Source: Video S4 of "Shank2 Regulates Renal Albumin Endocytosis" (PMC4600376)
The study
The authors ask whether the scaffolding protein Shank2 has a role in how the kidney handles albumin, using cultured podocytes and intravital multiphoton imaging of the exteriorised left kidney in anaesthetised 10- to 16-week-old wild-type and Shank2 knockout mice.

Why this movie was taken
It shows the kidney of a living Shank2 knockout mouse about 20 min after injection of FITC-labelled bovine serum albumin; a companion movie shows a wild-type mouse at the same stage. Green is FITC-albumin, but renal tubules also have autofluorescence, so not all green need be albumin. Nuclei are labelled with injected Hoechst dye (described as blue; it looks cyan in these frames). Single panel, 40x water-immersion objective, 85 frames. The methods give one image every 2 s for the intravital series, but the interval is not restated for this movie, and whether the focal plane was held constant is not stated. No clock or scale bar is visible in the frames supplied.

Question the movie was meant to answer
At this time after injection, where, if anywhere, is FITC-albumin found relative to the renal tubular cells of a Shank2 knockout mouse?

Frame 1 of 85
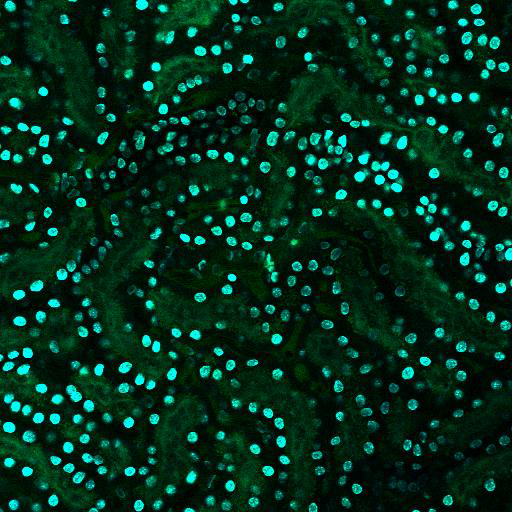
This is the cortex of a living kidney, built of tightly packed tubules with peritubular capillaries between them. Glomeruli normally hold back most plasma albumin. Proximal tubule cells retrieve what leaks through, as megalin and cubilin bind it at the apical brush border and endocytosis carries it to lysosomes. Shank2 is a scaffold protein, reported in other work at the proximal tubule apical membrane, and this mouse lacks it. The experiment asks whether, about 20 min after injection, FITC-albumin lies in the lumen, at the brush border, inside the tubular cells, or nowhere detectable.

The epithelium looks orderly: Hoechst-stained round nuclei run in curved rows that trace the tubule walls, while thinner, elongated nuclei between them probably belong to endothelial or interstitial cells. The tubular cytoplasm carries only a faint, diffuse haze, without a continuous bright apical band or dense endocytic puncta. That haze could be largely autofluorescence, so it does not by itself show uptake. Weak strands between tubules may be capillaries still holding labelled plasma. A few brighter granular spots near the centre could be albumin, lipofuscin-like material or cell debris. No glomerulus is clearly identifiable, so filtration cannot be judged here.

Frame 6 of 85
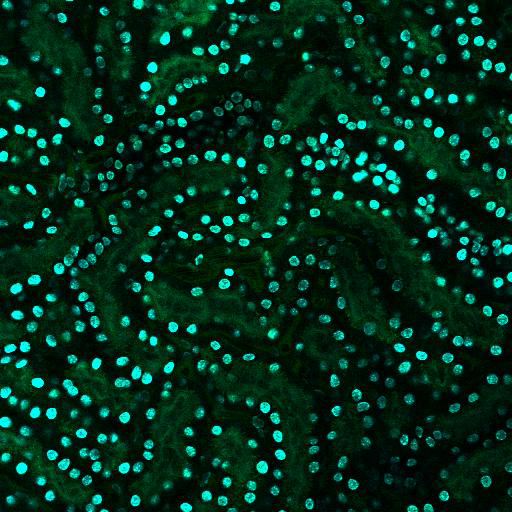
The tubular epithelium shows no visible gain of albumin over these frames; the living kidney is mostly shifting slightly through the optical section. Individual nuclei sharpen, fade or drop out while the rows they form along the tubule walls stay in place. Breathing or the pulse probably moves the tissue, although a drifting focal plane could add to this. Brightness changes in single cells therefore cannot be read as uptake or loss.

The same caution applies to the granular spots near the centre: the compact round one is gone by the end, and the clustered one has dimmed. Their fading alongside neighbouring nuclei fits a change in depth better than digestion or release of albumin, which could hardly be told apart from it here. The tubular cytoplasm keeps its faint, even haze, and the weak lines within some tubules, possibly apical borders or narrowed lumens, have not brightened. No endocytic puncta build up beneath them, so detectable albumin uptake remains undemonstrated, but low-level uptake is not excluded.

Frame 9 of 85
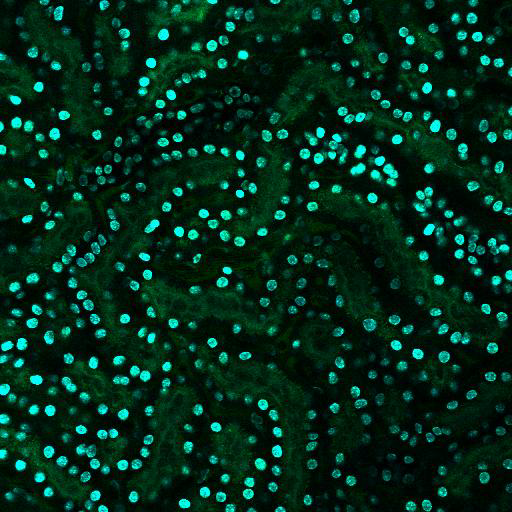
The tubular cells still show no progressive gain of albumin, and the optical section keeps sliding through a stable epithelium. In one haze-filled tubule, a nucleus comes into view within the cytoplasm between its two flanking rows. Cells cannot relocate that way in a few frames, so the section has probably moved into the tubule wall.

The haze differs between segments and stays that way. Some tubules have a faint, fairly even cytoplasmic signal, while the neighbouring zones with crowded nuclei remain almost dark. In other kidney work, proximal cells are the more autofluorescent, so the hazy segments are probably proximal and the dark ones distal or collecting. Autofluorescence alone could produce that contrast. The thin line inside the hazy tubule, possibly its apical border, persists without brightening or shedding puncta into the cytoplasm. The central granular cluster dims further, again without an obvious destination.

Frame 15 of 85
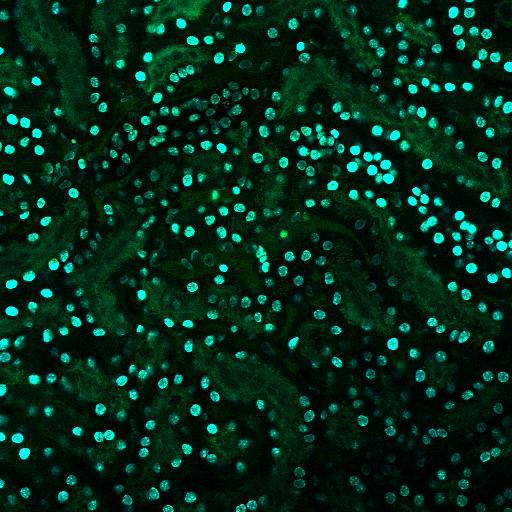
The optical section jumps to a different depth in this kidney, so the apparent reorganisation is not a tubular response. Until frame 14 the section slides slowly on, and the central granular cluster and compact spots fade out of it. At the last step most of the field returns to nearly the depth of the opening frames, while part of the lower third stays near the frame 14 section. The tissue moves little sideways, so the displacement is mainly in depth. A breath, a tissue shift or refocusing during a line-by-line scan could split the field this way; cells could not rearrange that fast.

The cluster and two compact FITC-channel spots reappear with the jump, which shows that they had only left the plane and had not been digested or exported. They could be albumin-filled vesicles, autofluorescent granules or interstitial cells. The same division remains: hazy, probably proximal segments beside dark, nucleus-rich ones, still without a sharp apical band or accumulating puncta. Smooth, curved strands between tubules are clearer and fit peritubular capillaries holding labelled plasma, though autofluorescence remains possible.

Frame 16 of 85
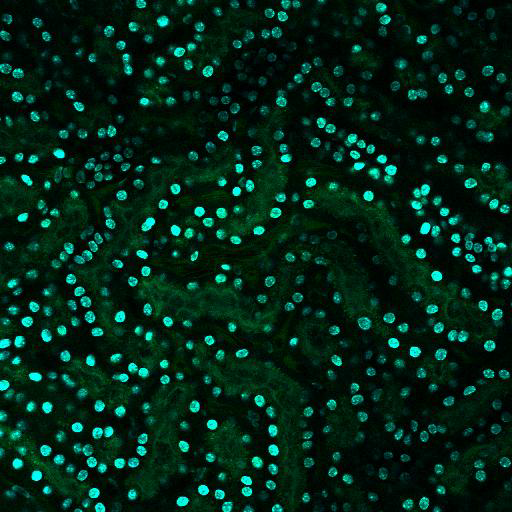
The kidney moves again rather than its tubules remodelling, and the movement is uneven. The upper third of the field shows dimmer nuclei from a depth not seen before, while the tubules below return almost exactly to the section present at frame 14. Much of the lower third was already near that depth and keeps its nuclei. A local tilt, or motion during part of a line-by-line scan, fits a field split into bands better than a single clean change of focus.

Both compact FITC-channel spots near the centre vanish with the granular cluster and surrounding nuclei, so they probably left the plane; digestion or export need not be invoked. The smooth curved strand beside them weakens, while the faint, streaked strands of frame 14 come back between nearby tubules. These could be capillaries with red cells passing through labelled plasma, or matrix fibres; their return in the same place makes motion streaks less likely.

Several winding segments, probably proximal, show a diffuse haze and faint internal outlines. Their cells still lack a bright apical band or clustered puncta, so albumin uptake remains undemonstrated.

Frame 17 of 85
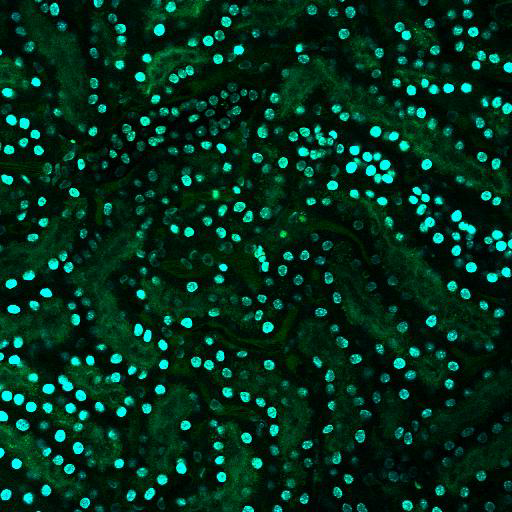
The kidney returns to nearly the depth of the opening frames, and now across the whole field, which points to displacement in depth and not to any change in the tubules. The upper two thirds also match the section at frame 15. A breath, a settling tissue shift or refocusing could each have carried the tissue away and back. The granular cluster and both compact FITC-channel spots reappear with the nuclei that surrounded them before, which strengthens the case that they only left the plane and were not digested or exported. A third compact spot, beside the smooth curved strand and barely visible at frame 15, is now clear. All three could be albumin-loaded vesicles, autofluorescent granules or interstitial cells.

The curved strand still fits a peritubular capillary holding some labelled plasma. Hazy, probably proximal segments come into section in the upper part of the field, and one near the top carries brighter, streaky signal along its walls. That could be albumin at an apical border, but it arrived together with new nuclei, so autofluorescence in a newly sectioned tubule explains it equally well. The nucleus-rich segments stay dark.

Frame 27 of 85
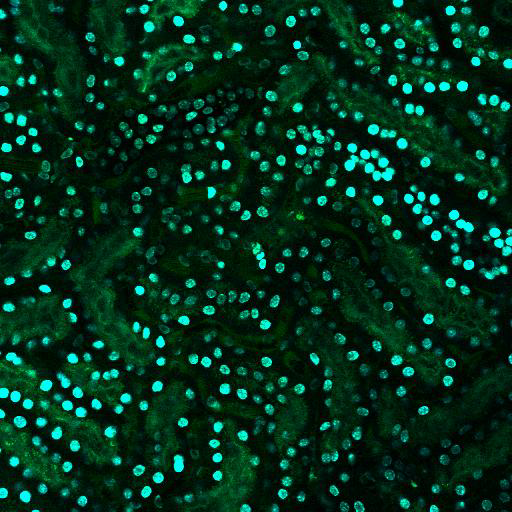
The tubular cells acquire no apical band or luminal signal, but fine FITC-channel granules become more conspicuous in some of them. Bright specks rise from about 25 to 35 per frame over the field, most clearly in the lower-left and upper-right segments, where they lie in cytoplasm between rows of nuclei. Albumin-containing endosomes or lysosomes could look like this, but so could autofluorescent lysosomes, which are common in proximal cells. The section is also sliding steadily away from its depth at frame 17, so new granules coming into view explain at least part of the rise.

A row of nuclei becomes clear near the centre around frames 20 to 22 and then stays. Faint outlines inside a winding hazy tubule become easier to follow, probably cell or luminal borders entering the section. Of the three compact central spots, two fade while the one beside the curved strand brightens, so they are separate structures, probably at different depths. The curved strand, possibly a capillary, remains weak, giving no sign of albumin leaving it for the tubules.

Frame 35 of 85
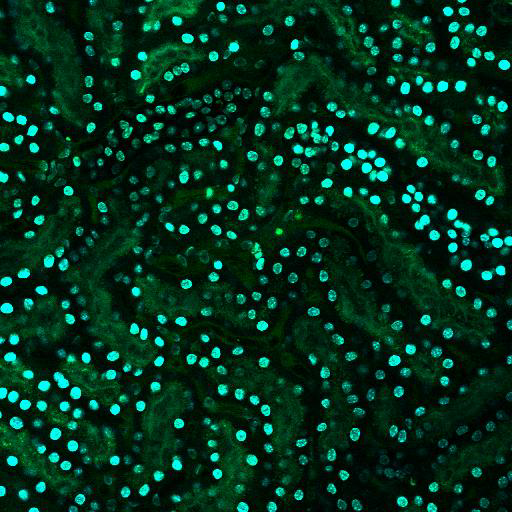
The kidney slides gradually back to nearly its depth at frames 17 to 20, and that return allows a fairer comparison of the tubular cells. Their brush borders and lumens remain free of any clear albumin band, but in the hazy segments the bright specks are about three times as numerous as in the first three frames, which lay at a similar depth. That could be a little albumin collecting in endosomes or lysosomes. Autofluorescent granules, light-induced autofluorescence or an imperfect depth match could do the same, so uptake is not demonstrated.

Nuclei are exchanged piecemeal along stable tubule walls, and the central row that came in earlier has partly faded. The two compact FITC-channel spots that had dimmed are bright again by frame 34, one beside the still-visible spot at the curved strand and the other on a faint, smooth strand where a bright nucleus had lain. Structures that leave and return with depth are fixed in the tissue; they could be interstitial cells or leukocytes with autofluorescent or albumin-filled granules, since they lie near possible capillaries.

In the long, probably proximal tubule on the right, a thin, speckled line along its axis becomes easier to follow. It may be apposed apical borders around a narrow lumen, but it sharpens as nuclei change along the same wall, so sectioning explains it without new uptake.

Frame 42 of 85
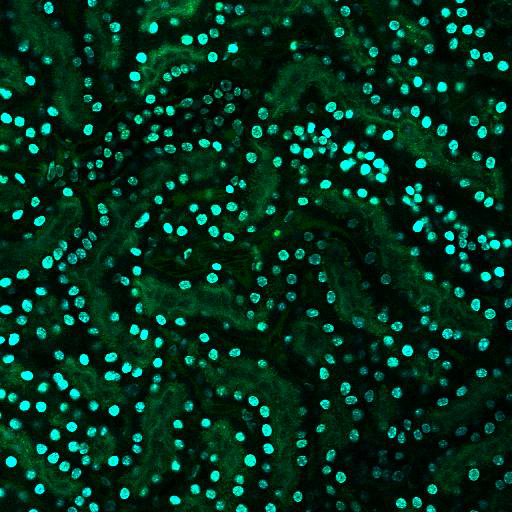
The tubular cells gain no visible albumin, and the kidney keeps settling gradually through the section. One tubule left of centre turns from a hazy patch into a well-defined winding segment by frame 39, flanked by rows of nuclei, with a faint line inside that may mark its narrowed lumen. Its cytoplasm carries the same even haze as its neighbours, without a bright apical band, so it was probably cut more fully rather than newly loaded.

The fine granules in the lower-left segments become sparser as nearby nuclei change. This favours passage out of the plane over lysosomal digestion, and they leave no brighter lumen behind. Of the three compact FITC-channel spots, one stays distinct while the other two fade, again fitting fixed structures at different depths.

Beside the newly sectioned tubule, an irregular, curved nucleus sharpens among fine parallel strands. It probably belongs to an interstitial, endothelial or immune cell, and the strands could be a vessel wall or matrix fibres as readily as albumin-containing plasma.

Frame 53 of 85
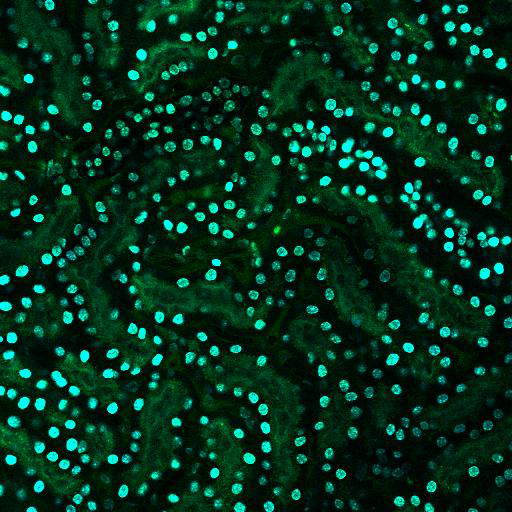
The tubular cells hold steady, with no visible gain of albumin and no new bright apical band, luminal filling or cluster of puncta. The kidney now moves only slightly, and most nuclei can be followed throughout. This is a fairer look than the earlier jumps allowed, but if frames are 2 s apart it lasts only about 20 s, too short to exclude slow endocytosis. Where signal already sits at 20 min therefore tells us more than its lack of growth.

In the upper-right tubule, probably proximal, the thin axial line and the specks in the adjoining cytoplasm strengthen and weaken repeatedly. Albumin binding, uptake and digestion would not reverse so quickly, so a small breathing motion probably moves an apical border and granules, perhaps autofluorescent lysosomes, through the section. The crowded, bright nuclei beside it remain in a dark segment. One compact FITC-channel spot near the centre persists and its neighbour partly returns, while the irregular interstitial nucleus shrinks from view, again fitting fixed structures at different depths.

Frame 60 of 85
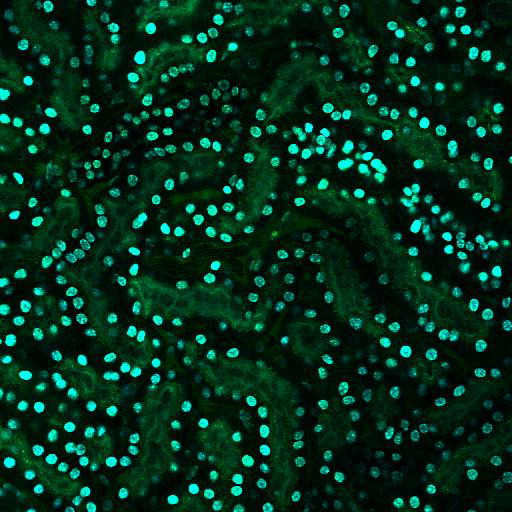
The tubular cells still gain no visible albumin, but a slight change in depth exposes more of their architecture. In the hazy tubule left of centre, probably proximal, the even cytoplasm gives way from about frame 55 to a faint mesh enclosing darker, rounded compartments. The section is probably grazing the epithelium, so that cell borders or apical membranes are seen face-on. Nuclei in the tubules below are exchanged over the same frames, which favours sectioning over new binding of albumin along membranes. Because the mesh branches, some internal lines I read as narrowed lumens may instead be cell borders.

The mesh stays weak, and no bright puncta gather inside its compartments, as heavy endocytic loading might produce. The persistent compact FITC-channel spot near the centre now fades with its neighbour, while the curved strand beside them, possibly a capillary, remains. No tubule beside them brightens, so loss from the focal plane is likelier than transfer of albumin into the epithelium.

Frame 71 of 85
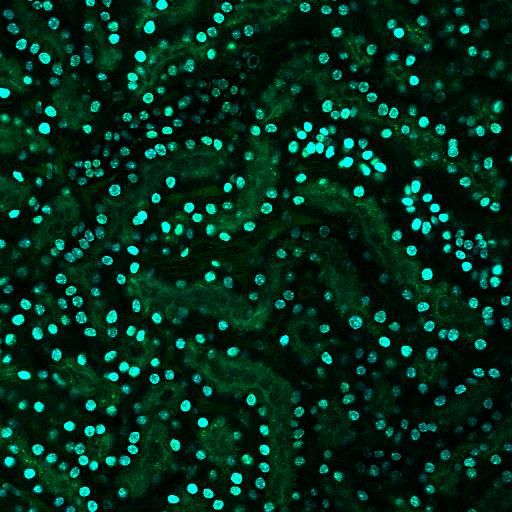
The tubular cells show no brush-border or luminal albumin, but the section now nearly matches the one at frames 12 to 14, and at that depth their fine specks have become about twice as numerous. The haze itself has brightened only slightly. The specks lie scattered in the cytoplasm of the long, probably proximal tubule at upper right and of the lower-left segments. A small amount of albumin entering endosomes or lysosomes could produce this rise in about two minutes if frames are 2 s apart, but light-induced autofluorescence in lysosomes or a small mismatch in depth could too.

In the hazy tubule left of centre, the mesh persists through about frame 65, then softens by frame 71 as nearby nuclei are exchanged. That reversal supports cell borders or apical membranes passing through the plane, rather than albumin binding to them and being cleared.

In the dark segments at upper right, probably distal or collecting, the crowded nuclei separate into clearer rows, one cluster forming a loose ring around a dark centre. If that centre is lumen, it holds no detectable FITC-albumin, though it could be dim cytoplasm.

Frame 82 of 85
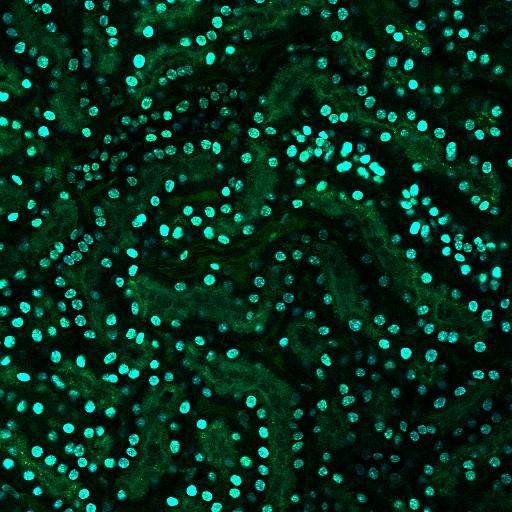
The tubular cells still show no apical band or luminal albumin; the kidney slides slowly to a slightly different depth, and other parts of the same tubules come into section. In the upper-right, probably proximal tubule, an even, finely speckled haze fills out from about frame 75, and a thin line beside its nuclei becomes easier to follow. Neighbouring nuclei sharpen or fade over the same frames, so a fuller cut through the cytoplasm and an apical or cell border explains this better than rapid loading. The specks remain scattered and barely increase in number, without gathering beneath that line, as endosomes filling from a bright brush border might.

The loose ring of nuclei in the dark segment holds its arrangement, with one member drifting out of focus, and its centre stays without FITC signal. That fits a small tubule cut across, although its lumen cannot be told from dim cytoplasm. Between tubules left of centre, smooth curved strands become clearer. They may be capillaries retaining labelled plasma, but autofluorescent matrix remains possible, and no adjoining epithelium brightens with them.

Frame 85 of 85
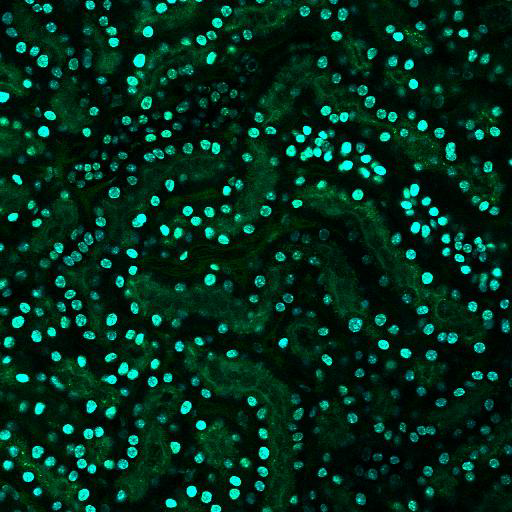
The tubular cells end the movie without albumin along the brush border or in the lumen, but with more fine specks in their cytoplasm than near the start. Most nuclei can be followed through these last frames with only slight changes in focus. The specks stay scattered in the lower-left and upper-right segments, and at similar depth they are two to three times as numerous as at frames 12 to 14. One hazy tubule at lower left encloses a small dark gap that persists. If it is lumen, it holds no detectable FITC-albumin, but an unlabelled interstitial space or a dim cell would look similar.

The wild-type companion movie, also about 20 min after injection, looks different: many of its tubular cells carry bright puncta, and the spaces between tubules hold strong FITC signal. In this knockout that interstitial or vascular signal is weak, so less labelled plasma, a different depth or different settings could contribute as well as impaired uptake. Tubules in the companion knockout series already show specks and thin apical lines before any FITC-albumin is given, so the specks here may be largely autofluorescent. Their rise could be slow, slight uptake or light-induced autofluorescence. One mouse of each kind cannot assign the difference to Shank2.

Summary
The proximal tubule normally retrieves filtered albumin: megalin and cubilin bind it at the brush border, and endocytosis carries it to lysosomes. In this Shank2 knockout kidney, about 20 min after injection, no step of that route became conspicuous. At 2 s per frame, the movie spans roughly 2.8 min.

From frame 1, hazy, probably proximal segments lay beside darker segments with crowded nuclei, and that division persisted; proximal tubules are recognised by autofluorescence, while distal and collecting segments lack it (PMC8988037). Most apparent change is depth. The section slid away from its starting depth by frame 14, jumped back in bands around frames 15–17, moved further until about frame 27, then drifted back past the opening depth toward the frame 14 section by frame 71. The granular cluster, compact spots and cell-border mesh came and went with it.

One change outlasts that motion. At matched depths the fine specks in hazy tubules became two to three times as numerous (frames 1–3 against 51–53; frames 12–14 against 70–72 and 83–85), while the haze brightened only slightly.

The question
I see no clear FITC-albumin in the tubular lumen, along the brush border or in dense vesicles within tubular cells. Weak strands between tubules may hold labelled plasma. Frames 42–53 offer the steadiest view. The wild-type movie at the same stage has many tubules filled with bright puncta and strong signal between tubules, so puncta this bright could have been seen. The knockout specks are sparser and fainter, and pre-injection frames of the other knockout movie already show specks and thin apical lines, so autofluorescence could supply much of them.

The movie answers the question partly: it argues against abundant albumin at the brush border or in vesicles in the sampled planes. It does not exclude slight uptake, poor filtration or earlier degradation. The wild-type comparison fits reduced uptake without Shank2, but it is one field per genotype, settings may differ, and the weaker signal between knockout tubules could mean less circulating label.

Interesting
1. The rise in specks at matched depth. It could be slow residual endocytosis of albumin, or lysosomal autofluorescence induced by the laser. I am fairly confident of the rise, since image noise and nuclear sharpness did not increase, but not of the cause. An uninjected knockout imaged with the same exposure, and an albumin label in another spectral channel with LAMP1 staining, would separate them.

2. Three compact FITC-channel spots near possible capillaries strengthen and fade with depth (frames 1, 15, 17, 35, 60). They might be macrophages or other interstitial cells holding albumin or autofluorescent pigment; compact bright bodies also occur before injection in the early wild-type movie. I am confident they are fixed structures, but unsure of their identity. Macrophage labelling and spectral imaging would test this.

3. The central granular cluster carries both Hoechst and FITC-channel signal, with a beaded outline (frames 1, 15, 35). It leaves by frame 14 and returns at 15. It could be a dying cell with fragmented chromatin, a leukocyte or several overlapping nuclei. Confidence is low. A z-stack with caspase and leukocyte markers would separate these.

